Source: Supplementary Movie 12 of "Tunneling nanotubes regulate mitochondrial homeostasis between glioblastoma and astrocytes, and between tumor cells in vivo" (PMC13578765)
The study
The authors film cultured human glioblastoma cells (U251 line and patient-derived stem cells, GSCs), alone or with mouse astrocytes, and tumours in live mice, to study thin cell-to-cell connections (tunneling nanotubes, TNTs) and the mitochondria in them.

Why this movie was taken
It belongs to a set (Movies 10-12) following mitochondria in TNTs of different cytoskeletal make-up. Tumour cells only, untreated, spinning-disk confocal. Which cells (U251 or GSC) and which TNT type is unsure. Left: colour composite; in related movies mitochondria are red, actin blue and microtubules green (here mitochondria look orange-yellow). Middle: mitochondria in grey, with some overlaid in red; this pseudo-colour is hand annotation by the authors, not a separate marker. Right: mitochondrial channel in red; circles probably mark tracked mitochondria. Clock 00:00 to 01:42, read as h:min; 52 frames, which fits 2 min intervals. Scale bar 10 µm.

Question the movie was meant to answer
What happens over time to the mitochondria seen in the connection between two cells?

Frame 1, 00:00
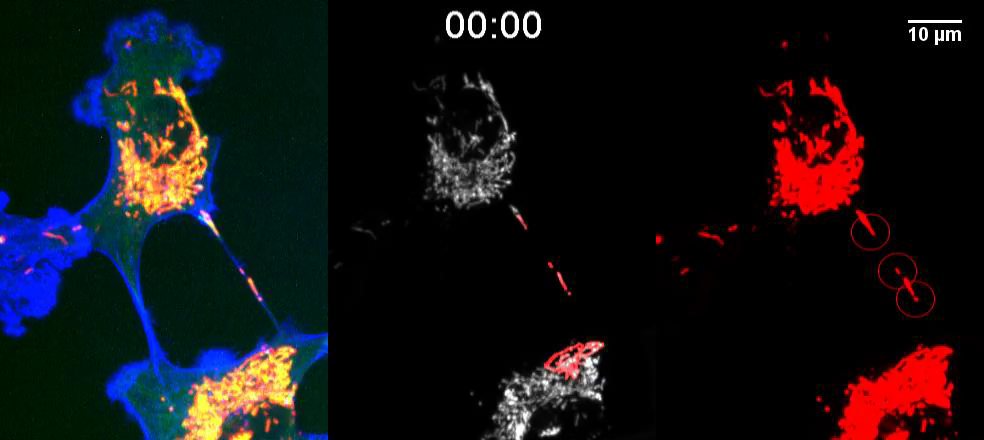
Two glioblastoma cells share a thin, nearly straight bridge about 25-30 µm long, and the question is whether the mitochondria inside it cross, stall or turn back. In each cell most mitochondria form a dense network around the nucleus, which appears as a dark, mitochondria-poor area in the upper cell. That cell also spreads broad, actin-rich ruffled margins above and to one side, where only a few isolated mitochondria have reached. A thicker, actin-lined arm descends toward the lower cell too, but no mitochondria are evident in it.

The thin bridge is already loaded. One elongated mitochondrion sits in its funnel-shaped mouth at the upper cell, tapering into the tube, and a short piece and a longer one lie in line further along, squeezed lengthwise by the narrow bore. Actin runs along the whole bridge, whereas microtubule signal is concentrated in one tapered segment with a short side branch, lying with the mitochondrion in the mouth, and is weak farther along. That matters because mitochondria elsewhere travel long distances on microtubules using kinesin and dynein, while myosins can move them on actin.

A single frame gives neither direction nor donor, and cannot show whether the bridge is open at both ends. The authors' marking of some mitochondria at the lower cell's near edge probably flags a destination or origin to follow.

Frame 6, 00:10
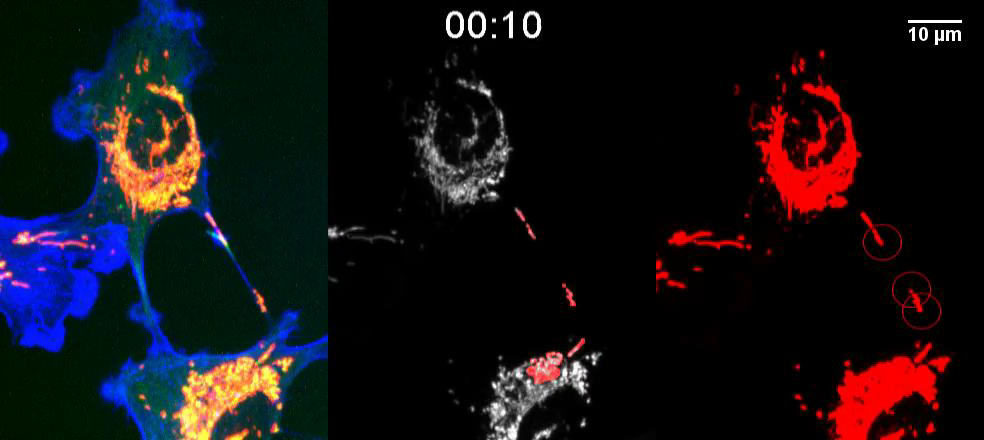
The mitochondria in the bridge creep toward the lower cell without yet reaching it, while both cells' own networks reach for its ends. The upper one holds in the mouth until about 00:04, its front advances almost 5 µm by 00:08, then it slips back slightly, for a net gain of roughly 2 µm. Further along, the short piece closes on the longer one by 00:06; whether they fuse or just touch is unresolved. The leading end gains only about 2 µm and stays short of the lower cell. The microtubule-rich segment moves with the upper mitochondrion, so it looks less like a fixed track than a short bundle or pocket carried along.

Known microtubule motors move at fractions of a micrometre per second or faster, so this looks like short runs between long pauses, perhaps limited by the narrow bore or tethering.

At 00:02 the lower cell's network sends a fine mitochondrial strand several micrometres up the bridge, almost to the leading mitochondrion; it is gone by 00:04. The lower end is therefore probably open, and the leading piece could belong to either cell. At 00:08 the upper cell's network likewise reaches to the mouth behind the rear mitochondrion, then pulls back. By 00:10 an elongated mitochondrion stands out at the lower cell's edge.

The actin-rich side sheet may belong to a third cell, since its mitochondria appear from beyond the field.

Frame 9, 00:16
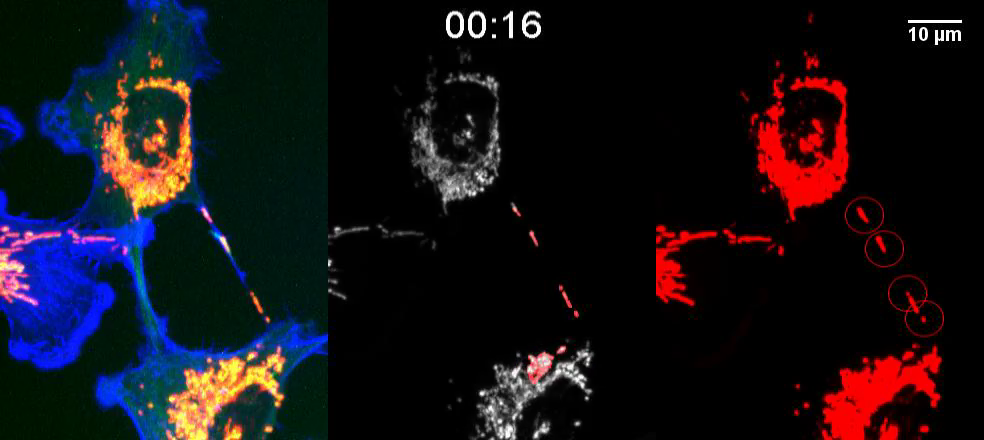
The mitochondria in the bridge break into more pieces while hardly advancing. The single elongated mitochondrion near the upper cell resolves into two by 00:12, and a gap of about 3 µm remains at 00:16. Its rear half has slipped about 1 µm back toward the upper cell while its front half gained about 1 µm, keeping the microtubule-rich segment with it, so opposed pulling could have aided fission, although two touching mitochondria parting would look similar. Near the far end, a small piece separates at the leading tip by 00:14-00:16 and reaches the lower cell's margin, roughly 2 µm further on, without visibly joining its network. The pieces that met earlier may therefore have touched rather than fused.

The elongated mitochondrion at the lower cell's edge shortens to a small remnant, probably by retraction or fragmentation, with no sign of entering the bridge.

Meanwhile the neighbouring cell's long mitochondria extend about 6 µm to the root of the thick arm, and a strand from the upper cell's network also points there. The arm carries microtubule signal, but no mitochondria are evident along it.

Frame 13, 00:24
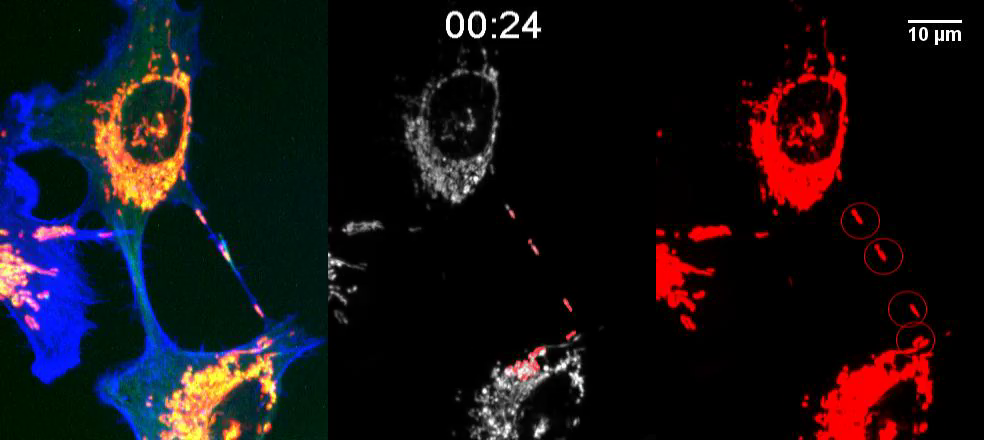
The leading mitochondrion leaves the bridge and enters the lower cell, the first clear passage out of the tube. After lining up closely with the piece behind it at 00:18, it stands apart again by 00:20, bends into a hook at the tube's end at 00:22, and by 00:24 lies inside the cell's margin, roughly 4 µm from its 00:16 position. The lower cell's own mitochondria send a strand out to that edge from 00:20, so contact looks likely, but fusion is unresolved, and the donor cell remains unproven because this piece was already in the bridge at the start.

The other three mitochondria barely follow, shifting about 2 µm or less. Exit is therefore piece by piece, not bulk flow, which fits individual motor engagement or release from tethering.

The neighbouring cell meanwhile reverses: a small mitochondrion crosses over the thick arm at 00:20, then its long mitochondria bunch backward as its margin thins and withdraws, leaving retraction fibres. Its process probably overlies the arm without feeding mitochondria into it.

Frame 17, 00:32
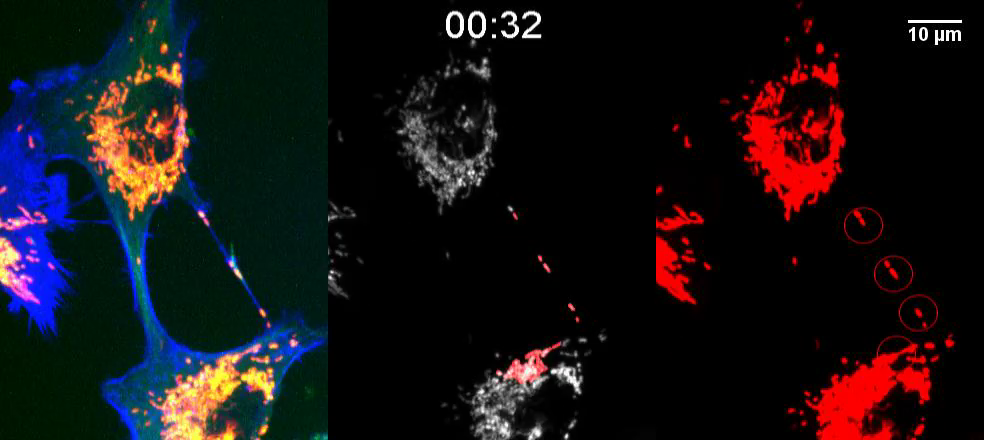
The passage is now selective. The mitochondrion that had left the thin bridge moves inward after 00:28, and by 00:30 a strand continuous at this resolution links its position to the lower cell's network. That suggests integration, although contact without fusion would look the same.

In the bridge, the second mitochondrion advances about 3-4 µm and resolves into two pieces, while the one nearest the upper cell stays almost still. The leading one also shows a separate front fragment about 2 µm ahead. The microtubule-rich segment, with its side branch, keeps pace with the second mitochondrion and tapers ahead of it, so cargo and label move as one unit, perhaps as a short microtubule bundle or a local swelling.

The thick arm now carries mitochondria too. One small organelle leaves the upper cell's root, covers about 6 µm between 00:26 and 00:28, then slows and stalls by 00:32. A fainter one nears the lower cell. A wider, microtubule-rich path probably permits faster runs. The upper cell's network loosens into filaments with a tongue pointing into this arm, while the neighbour retracts to thin fibres, making the upper cell the likelier source.

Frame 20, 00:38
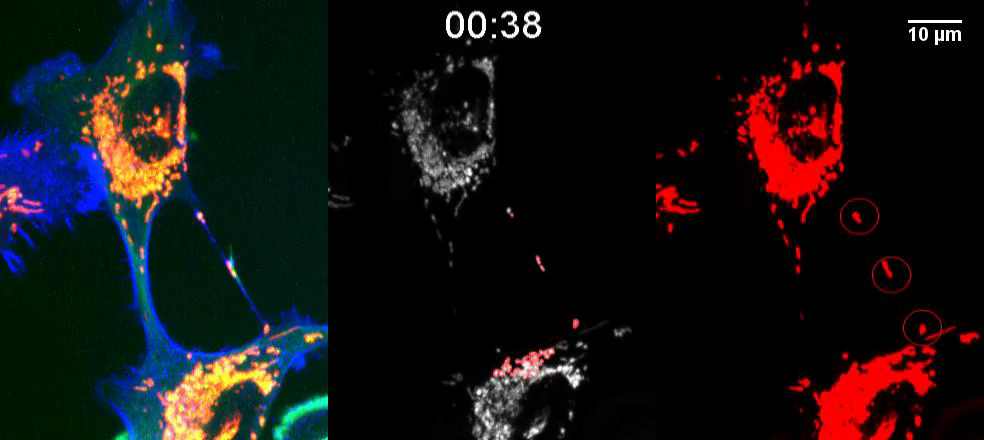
The upper cell now commits several mitochondria to the thick arm, while the thin bridge holds its cargo. The organelle stalled in the arm barely moves to 00:36, when a mitochondrion about 5 µm long extends behind it from the upper cell's network. By 00:38 that strand is shorter and near the network, but a file of short pieces has entered along the arm's other side. This strengthens the upper cell as source; the broad microtubule-containing base probably offers parallel tracks, though delivery to the lower cell is not yet seen.

In the thin bridge, the two upper mitochondria make no net advance, and the second's two pieces look rejoined. At the exit, the rear piece closes on its leader, leaving one rounded body at the lower cell's margin; fusion, tight apposition or departure of one piece would all fit.

Networks in both cells look more granular, perhaps through fission, although focus could contribute. The neighbour's retraction was only local: its actin-rich lobe advances about 7 µm to meet the upper cell. From 00:34 a tubulin-bright process, probably of a further cell, appears on the lower cell's far side, away from both connections.

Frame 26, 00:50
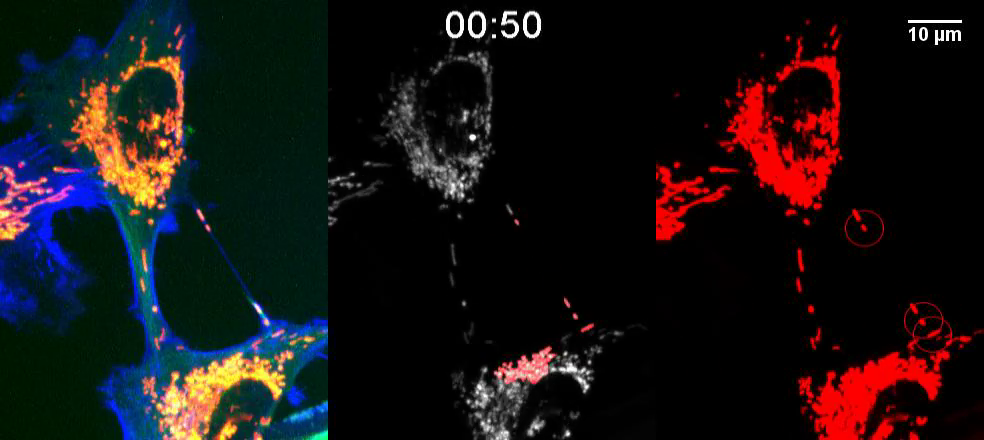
The thin bridge completes a second delivery and then resumes transport. The rounded body leaves the tube by 00:40 and by 00:42 lies elongated just inside the lower cell's margin. The second of the upper mitochondria barely moves until 00:44, then covers about 2, 3 and 3 µm in successive intervals to reach the lower cell's edge by 00:50, its longest run so far. The microtubule-rich segment, now several micrometres long, travels with it, while the mitochondria near the upper cell lag and part into two pieces. This again argues against bulk flow and fits renewed motor engagement or release from a tether. Behind the traveller the bridge's actin signal falls by about a third between 00:44 and 00:50, so the tube is probably thinning or losing filaments.

The thick arm becomes a steady route: the upper cell's strand detaches, and a file of short mitochondria spreads downward, with pieces at the lower cell's root by 00:50. Delivery now looks likely, though mixing with resident mitochondria is unresolved.

The neighbour's actin-rich lobe passes under or over the upper cell and starts to pull back by 00:50. A separate actin lobe, perhaps its leading tip, appears on the far side of the arm's root by 00:44 and persists. The neighbour's mitochondria follow toward the contact, but overlap does not show transfer.

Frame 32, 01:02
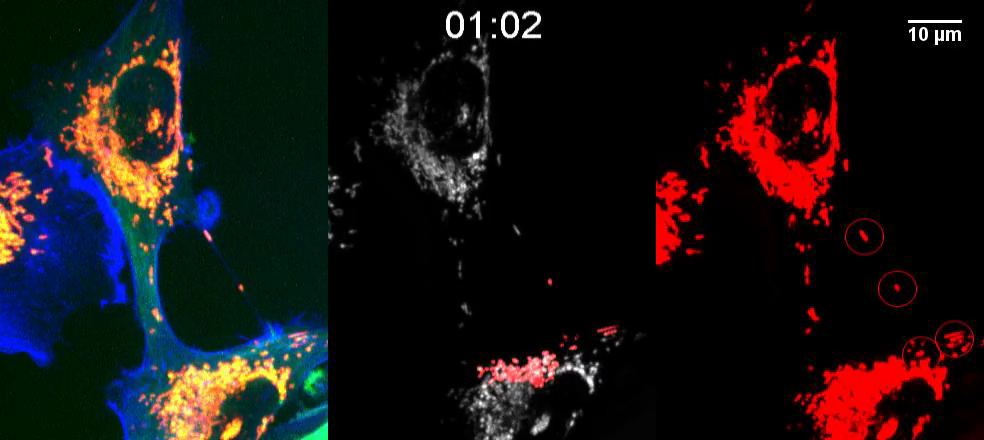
The thin bridge completes a third delivery and then moves the next piece alone. The travelling mitochondrion leaves the tube by 00:54 and lies along the lower cell's margin near earlier arrivals; by 01:02 elongated mitochondria extend several micrometres farther along it, though individual identities and fusion are uncertain. Its microtubule-rich segment goes with it and remains as a short spur at the bridge's lower root, so microtubules appear to be delivered with the cargo. The tube left behind has almost no detectable microtubule signal, and its actin signal drops to about a quarter of its 00:44 level by 00:58.

Still, the lower of the two pieces near the upper cell covers about 11 µm from 00:52, at a fairly steady 2-3 µm per interval. Its partner advances only about 4 µm, so their gap widens. About 1 µm/min, or 19 nm/s, is slow for motors in open cytoplasm but close to the mean of 17.5 nm/s in cardiac-cell nanotubes (PMC5833423), where it depended on microtubules. Here the tracks are unseen: sparse microtubules below detection, or actin-based movement, would both fit. A rounded, actin-rich protrusion forms beside the bridge's root.

In the thick arm, mitochondria at the lower root are no longer distinct after 00:52, while the file above mostly stalls as more enter from the upper cell.

The neighbour withdraws its upper contact into retraction fibres, the actin lobe beside the arm's root is gone by 00:54, and the neighbour then ruffles toward the arm.

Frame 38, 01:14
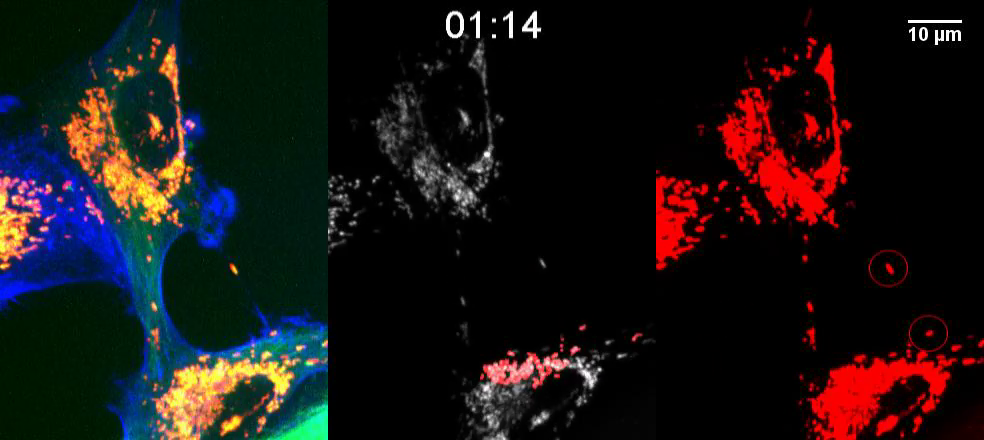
The thin bridge delivers again, and its last mitochondrion finally commits to crossing. The leading piece covers about 10 µm at a fairly steady 1-3 µm per interval, nears the lower cell's margin by 01:10 and lies inside it by 01:14, separate from the resident network.

Its partner behaves independently: it backs up slightly toward the upper cell until 01:06, then reverses and speeds up to about 3 µm per interval. It carries no microtubule-rich segment like the earlier traveller's, and the tube ahead of it shows almost no microtubule signal, so what moves it is open. The actin-rich protrusion at the root spreads along the bridge meanwhile and its tip stays close behind the organelle until 01:12; whether it pushes the organelle in or merely ruffles nearby is unresolved. By 01:14 the mitochondrion has pulled several micrometres clear of that tip, so pushing alone cannot explain the whole run.

In the thick arm, short mitochondria collect at the lower root while the upper stretch thins out, consistent with continued downward traffic.

The neighbour's actin ruffle overlaps the upper cell and arm around 01:04-01:10, then flattens. Its mitochondria advance to the contact in its wake, with no clear transfer.

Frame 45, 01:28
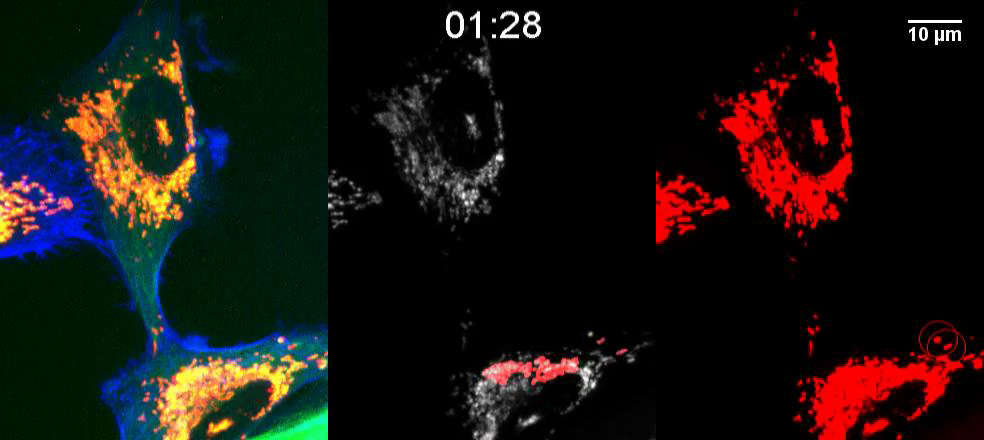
The thin bridge clears its last mitochondrion and then disappears as an actin-containing connection. The organelle moves about 6 µm, 5 µm and 3 µm in successive intervals, faster than any earlier piece, and lies at the lower cell's margin by about 01:20. It then settles beside the previous arrival, still separate from the resident network at 01:28. The already faint actin thread is barely detectable at 01:16, mainly persisting as a stub on the lower cell, and is gone by 01:20, while the actin-rich protrusion at its root shrinks back toward the upper cell. The final run may have been carried by a detached tube recoiling into the lower cell, but about 45 nm/s is still within the top speed of about 80 nm/s seen in other nanotubes (PMC4572865), so transport along an intact tube is not excluded. No membrane marker shows when the tube broke.

The thick arm persists as the remaining connection. Short mitochondria file downward until about 01:26, then its middle largely empties while several remain at the lower root, suggesting a lull in supply from the upper cell.

The neighbour's long mitochondria touch the contact until 01:20, then bunch back as its margin retracts onto fibres, again without clear transfer.

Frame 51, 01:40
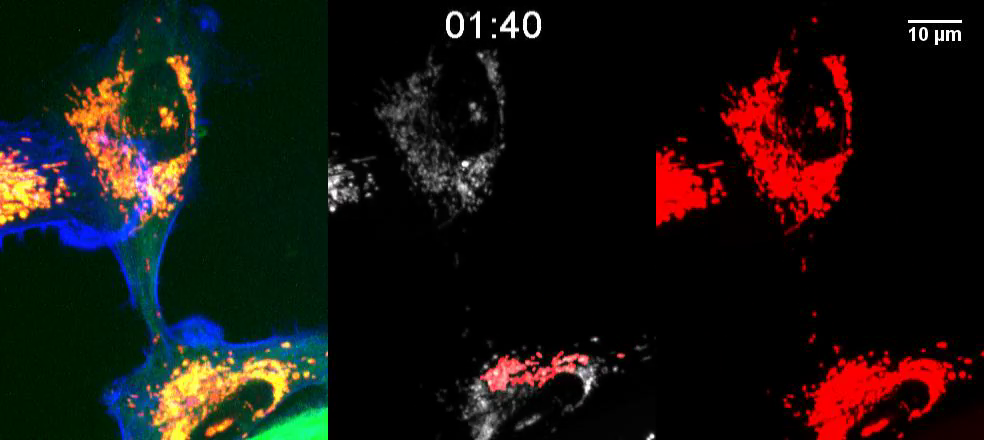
The thin bridge does not reform. The upper cell has already lost the protrusion at the bridge's root, and it also withdraws a second actin-rich lobe, higher on the same flank, by about 01:34. In the lower cell, the last two delivered mitochondria draw close to the resident network: one is still faintly separate at 01:38 and can no longer be told apart by 01:40, when the other still stands off near the margin. They have been retained, but fusion remains unproven.

The thick arm's lull was brief. The upper cell's network extends short mitochondrial strands into the arm's mouth at 01:34, and by 01:38 several new pieces are strung along it, some reaching the lower root. At 01:36 one lies higher than those seen at 01:34, so either a new piece arrived quickly or some move backward.

The neighbour re-extends its lamellipodium from 01:30, advancing roughly 10 µm over or under the upper cell. Its long mitochondria reach out until 01:36, then give way to shorter, rounder ones, through fission or retraction, with no clear transfer. The lower cell swells an actin-rich lobe beside the arm's root.

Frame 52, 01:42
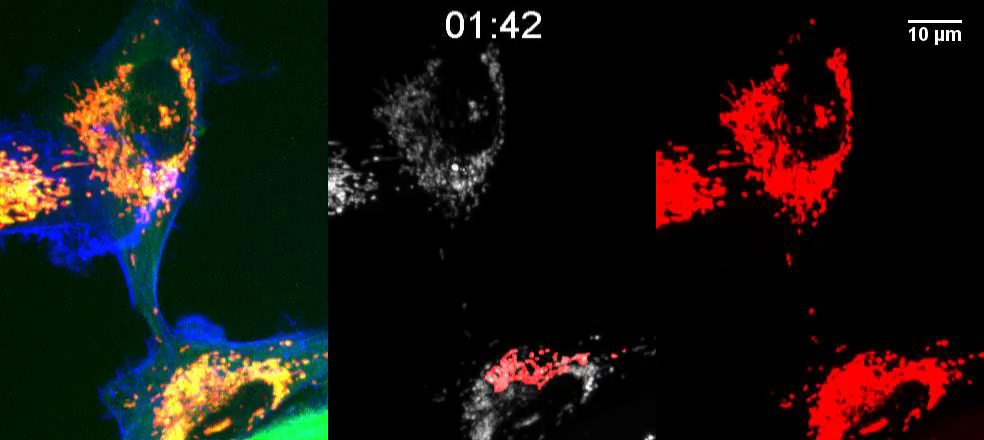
The thick arm is still carrying mitochondria at the end, but only in fits and starts. The strand the upper cell held at the arm's mouth is gone, and an elongated mitochondrion now lies about 5 µm further down, along the arm's neighbour-facing side. The strand may have entered there, or the pair previously mid-arm may have shifted sideways by 2-3 µm, which would suggest a change of track. The pieces near the lower root hardly move, so no new delivery is seen.

The neighbour pushes its actin-rich edge 3-4 µm further across the upper cell, and its free margin frays into ruffles. One of its mitochondria now reaches the upper cell's network, but because the cells overlap, this does not show transfer.

Over the whole movie, the thin bridge empties piece by piece into the lower cell and is lost, leaving the arm as the remaining route. The lower cell retains these mitochondria, but neither fusion nor the original donor is proven.

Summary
Glioblastoma cells can keep mitochondria in thin, actin-containing bridges and move each one separately. At 00:00 the bridge between the upper and lower cells is already loaded. Its mitochondria creep, pause and separate into shorter pieces until 00:16. Five bodies then reach the lower cell one by one: by 00:24, 00:40-00:42, 00:54, 01:14 and 01:20. The third runs from 00:44 together with a microtubule-rich segment; the last backs up slightly and reverses after 01:06. This unequal timing argues against bulk flow and fits intermittent motor engagement or tethering, although no motor was imaged. The bridge's actin signal falls to about a quarter between 00:44 and 00:58, long before the bridge is lost around 01:16-01:20.

A broader arm containing actin and microtubules joins the same cells. From 00:26 the upper cell sends short mitochondria into it, in bursts with stalls, and the arm remains at 01:42. The neighbouring cell repeatedly advances and withdraws its actin-rich edge over or under the upper cell, without clear mitochondrial transfer.

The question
The mitochondria in the thin bridge all move, with pauses and small reversals, into the lower cell, and the tube empties. The movie answers this clearly. Their later fate is only partly answered. They stay in the lower cell and come to lie near or within its network by 01:40-01:42, but identities blur and fusion is unproven. The marked network is the authors' hand annotation, so it is not independent evidence. Origin is unproven because the bridge was preloaded: the rear mitochondria probably came from the upper cell, but at 00:02 a strand from the lower cell's network reaches up the tube almost to the leading piece, so that one could belong to either cell.

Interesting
First, bridge loss may deliver cargo. The last mitochondrion moves fastest, 5-6 µm per interval, as the faint remaining actin thread disappears around 01:14-01:20. A severed tube may recoil with its contents into the lower cell. Confidence is low to moderate, because this speed (about 45 nm/s) is within the range reported for transport in other nanotubes (up to about 80 nm/s, PMC4572865) and no membrane was imaged; laser-cutting tubes while imaging membrane and mitochondria every second would test it.

Second, a tapered, branched microtubule-rich segment travels with one mitochondrion from the mouth at 00:00 into the lower cell at 00:54. It moves as a unit, so it may be a short bundle carried as cargo, or label-filled cytoplasm around the organelle. The other bridge mitochondria have no such segment, and the last two cross a tube with almost no detectable microtubule signal, so actin-based movement or microtubules below detection are both open. Super-resolution tubulin imaging, nocodazole and myosin inhibition would help.

Third, all thin-bridge cargo ends in the lower cell, and the arm's traffic is mostly downward. In the arm, shared microtubule polarity could bias donation, although preloading and few events keep confidence low. EB3 comets would show polarity, and photoconverting mitochondria in either cell would establish donor and later fusion.

